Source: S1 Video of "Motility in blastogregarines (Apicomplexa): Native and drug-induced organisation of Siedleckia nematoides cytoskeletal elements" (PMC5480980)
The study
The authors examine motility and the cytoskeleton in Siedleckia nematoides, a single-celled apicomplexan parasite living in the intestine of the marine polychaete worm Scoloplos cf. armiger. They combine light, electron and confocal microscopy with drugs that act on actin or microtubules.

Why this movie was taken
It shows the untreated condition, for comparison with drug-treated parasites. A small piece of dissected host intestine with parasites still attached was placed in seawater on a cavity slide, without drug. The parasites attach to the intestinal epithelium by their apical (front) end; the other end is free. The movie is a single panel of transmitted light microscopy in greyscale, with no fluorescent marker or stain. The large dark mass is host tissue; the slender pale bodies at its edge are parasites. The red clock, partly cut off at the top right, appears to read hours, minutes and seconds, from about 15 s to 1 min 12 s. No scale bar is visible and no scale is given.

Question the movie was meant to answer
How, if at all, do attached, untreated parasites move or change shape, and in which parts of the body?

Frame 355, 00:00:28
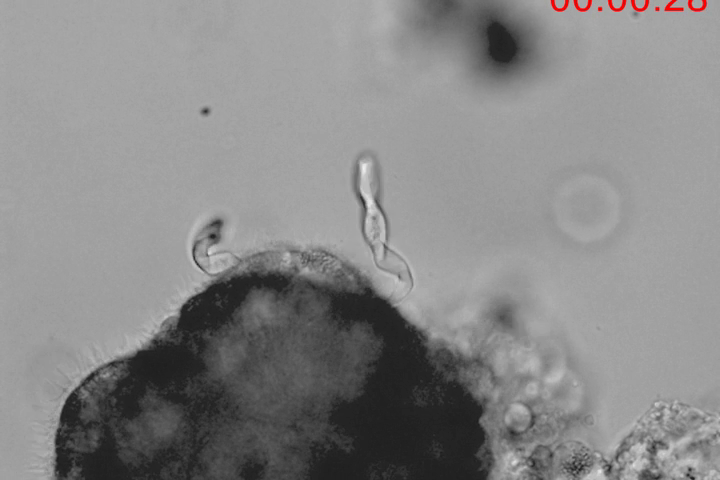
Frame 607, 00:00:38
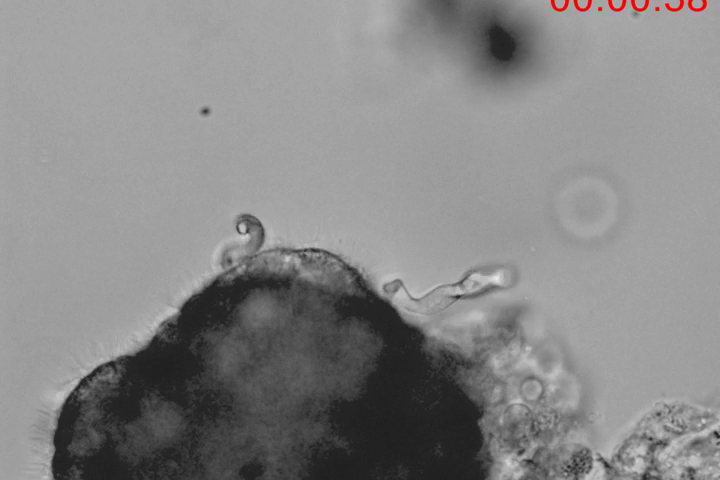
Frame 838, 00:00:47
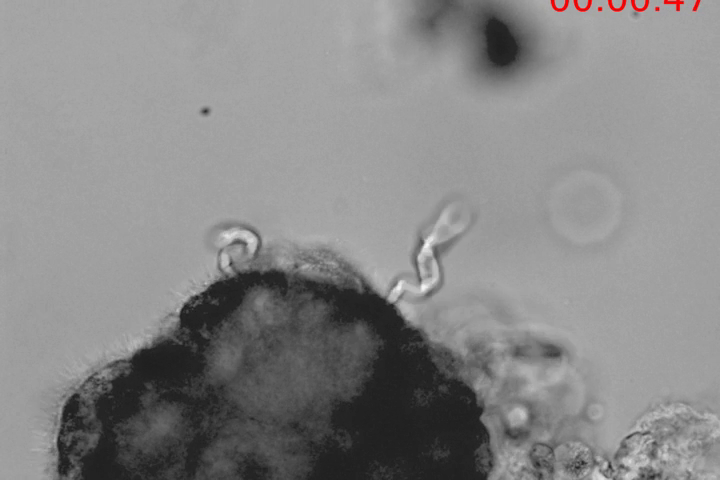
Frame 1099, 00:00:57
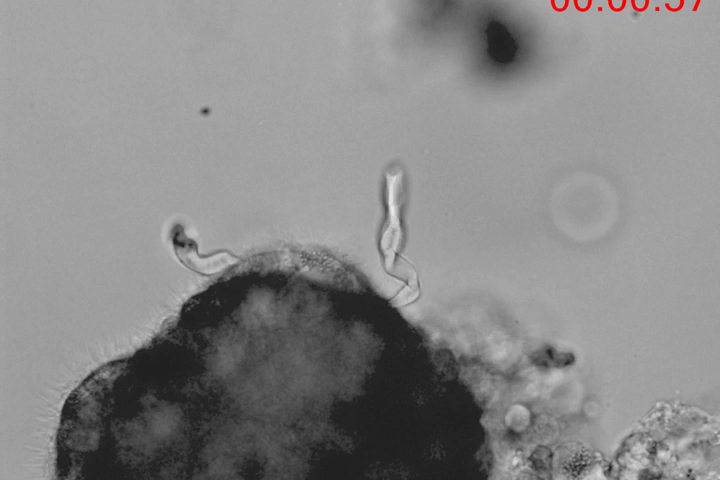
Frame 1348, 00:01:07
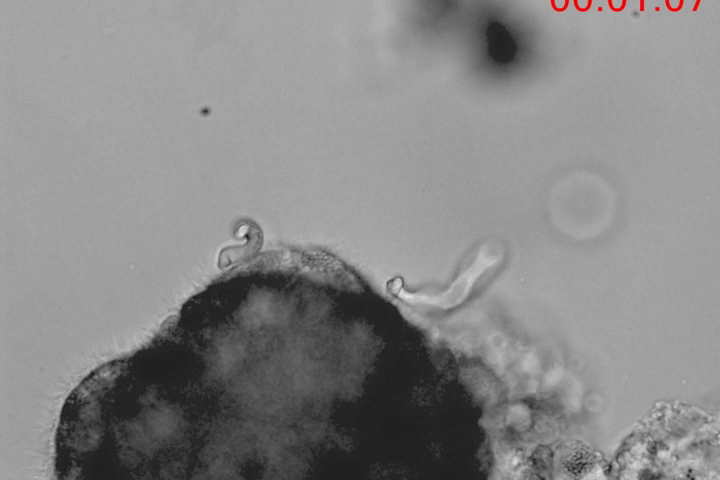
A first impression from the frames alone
The crest cell slows for about two cycles, into an apparent 1:2 step with its neighbour, then returns to its faster rhythm. Seen: on the evenly sampled sheets the crest cell is straight and pointing away at frames 168, 335, 502, 712, 921, 1088, 1255 and 1423. The intervals are about 167, 167, 210, 209, 167, 167 and 168 frames. The two long cycles nearly equal two neighbour cycles (about 105 frames each). In that stretch paired postures recur: crest cell away with neighbour unrolled (502, 712, 921), folded with neighbour leaning (544, 753, 963), leaning to the crest with neighbour coiled (586, 795, 1004). My notes called the timing irregular and uncoupled, and missed this structure. Inference: the cell may switch between two cycle lengths, or be briefly entrained through water or tissue. Caution: the sheets sample every 42 frames, so intervals are quantised and two long cycles could be chance. Refocusing overlaps the episode but should not change one cell's timing alone.

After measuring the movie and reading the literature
A waving gut parasite briefly holds its fold
One single-celled parasite waving from a piece of worm gut took about a quarter longer over two of its eight recorded waves, lingering in folded positions, so that for about 16 seconds it made one wave for every two of its neighbour's.

Siedleckia nematoides hangs by its front end from the gut lining of a marine worm and waves the rest of its body. In this untreated movie the first reader noticed that the parasite near the tissue crest slowed for two cycles, to about one step for every two of its neighbour's. What this cannot settle should come first: it is one pair in one movie, with two long cycles of eight, and no other movie of the paper offers an untreated attached pair.

The timing is real. Tracking posture in every third frame gave crest-cell cycles of 162, 169, 163, 201, 216, 171, 159 and 177 frames, and a template-free position measure also found two long cycles there. Ordinary cycles last about 6.5 s and the long ones about 8.2 s. The neighbour keeps a period near 106 frames. The phase between them drifts, is flat at frames 496, 697 and 913, and drifts again. The visible clock did not slow.

The pixels refine the description. The cell lingers around its folds. In the first long cycle nearly all the excess is in the second half, when the body arches over beside its stalk; in the second it is split about equally between the two halves. Close-ups show the arch almost motionless at frames 634-661 and 856-868 before it opens quickly; in ordinary cycles it swings through. A weaker version appears in the last full cycle.

Graded second halves argue against two fixed rhythms, although whole-cycle lengths leave a gap and eight cycles cannot decide. Entrainment is not excluded but has little support: reshuffling the same cycles gives as long a plateau 17% of the time, and dependence on the neighbour's phase reached only p = 0.063, chosen after looking. Two adjacent slow cycles that happened to last near twice the neighbour's suffice. Snagging on the epithelium is one possible cause and is untested.

One lead points the other way. A blurred third body, probably a parasite, has a period of 211.9 frames, twice the neighbour's 105.9, over seven cycles. Other parts of its cycle scatter more, and a chance ratio is possible.

The passages read and the two display items opened (Fig 1, Table 3) give pendular and wavy movement and average beat rates, with no cycle-by-cycle timing. Transient locking with slips is established for paired Volvox flagella (PMC4113993), over thousands of beats. Long recordings of close, distant and isolated parasites in a fixed focal plane would decide.

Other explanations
1. Brief entrainment by the neighbour (about 12%). For: the flat phase. For: second-half duration varies with neighbour phase at mid-cycle; the three longest start at phase 0.71-0.81 (R2 0.60, surrogate p = 0.063, 8 cycles, chosen after looking). Against: starts at 0.63 and 0.97 give no delay, cycle 1 had neighbour phase 0.31 at three-quarter cycle, like the long cycles (0.26, 0.31), without a hold, and no lock lasts. 2. Two discrete cycle lengths (about 8%). For: the gap in whole-cycle lengths. Against: graded second halves, with cycle 8 intermediate; 8 cycles cannot settle it. 3. A common cause slowing all cells, such as flow, temperature or disturbance at refocusing (about 6%). For: two neighbour intervals rise to 113 and 112 at frames 706-931. Against: about 7% there versus 25% in the crest cell. 4. Sampling, playback or focus artefact (about 2%). Against: dense tracking, the clock and template-free measures.

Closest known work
PMC4113993 (passages opened), the nearest: pairs of Volvox flagella lock at close spacing, show short synchrony with phase slips at intermediate spacing, and drift when more than about two lengths apart. Same kind of drift-plateau-drift trace; there it is 1:1, over thousands of beats with spacing varied, here near 1:2, two cycles, one pair. What is left as new is only the description of such a short plateau, with pauses in folded postures, in one attached blastogregarine. PMC5480980 (passages opened): same species and movie; average beat rates only. PMC5669490 (passages opened): Selenidium archigregarines with pendular, bending and coiling movement; no timing between cells in the passages returned. PMC3973360 (not opened): Chlamydomonas flagella that lock and slip.

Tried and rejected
Surrogate tests of the plateau (p = 0.17), of neighbour-phase dependence (p = 0.063) and of third-body phase dependence (p = 0.30) did not support coupling. Single-template trackers for the neighbour jitter by 10 frames or more, so a median over seven templates was used. The S2 autocorrelation mixes scenes and was not used. Rightmost-centroid peaks for the neighbour missed events late in the movie and were not used for intervals. An early description of one pause in one posture was narrowed, because the second long cycle slows at both folds. A check returned no output and was rerun as a check. Flow, contact and depth could not be measured. No tool calls remained for further tests.

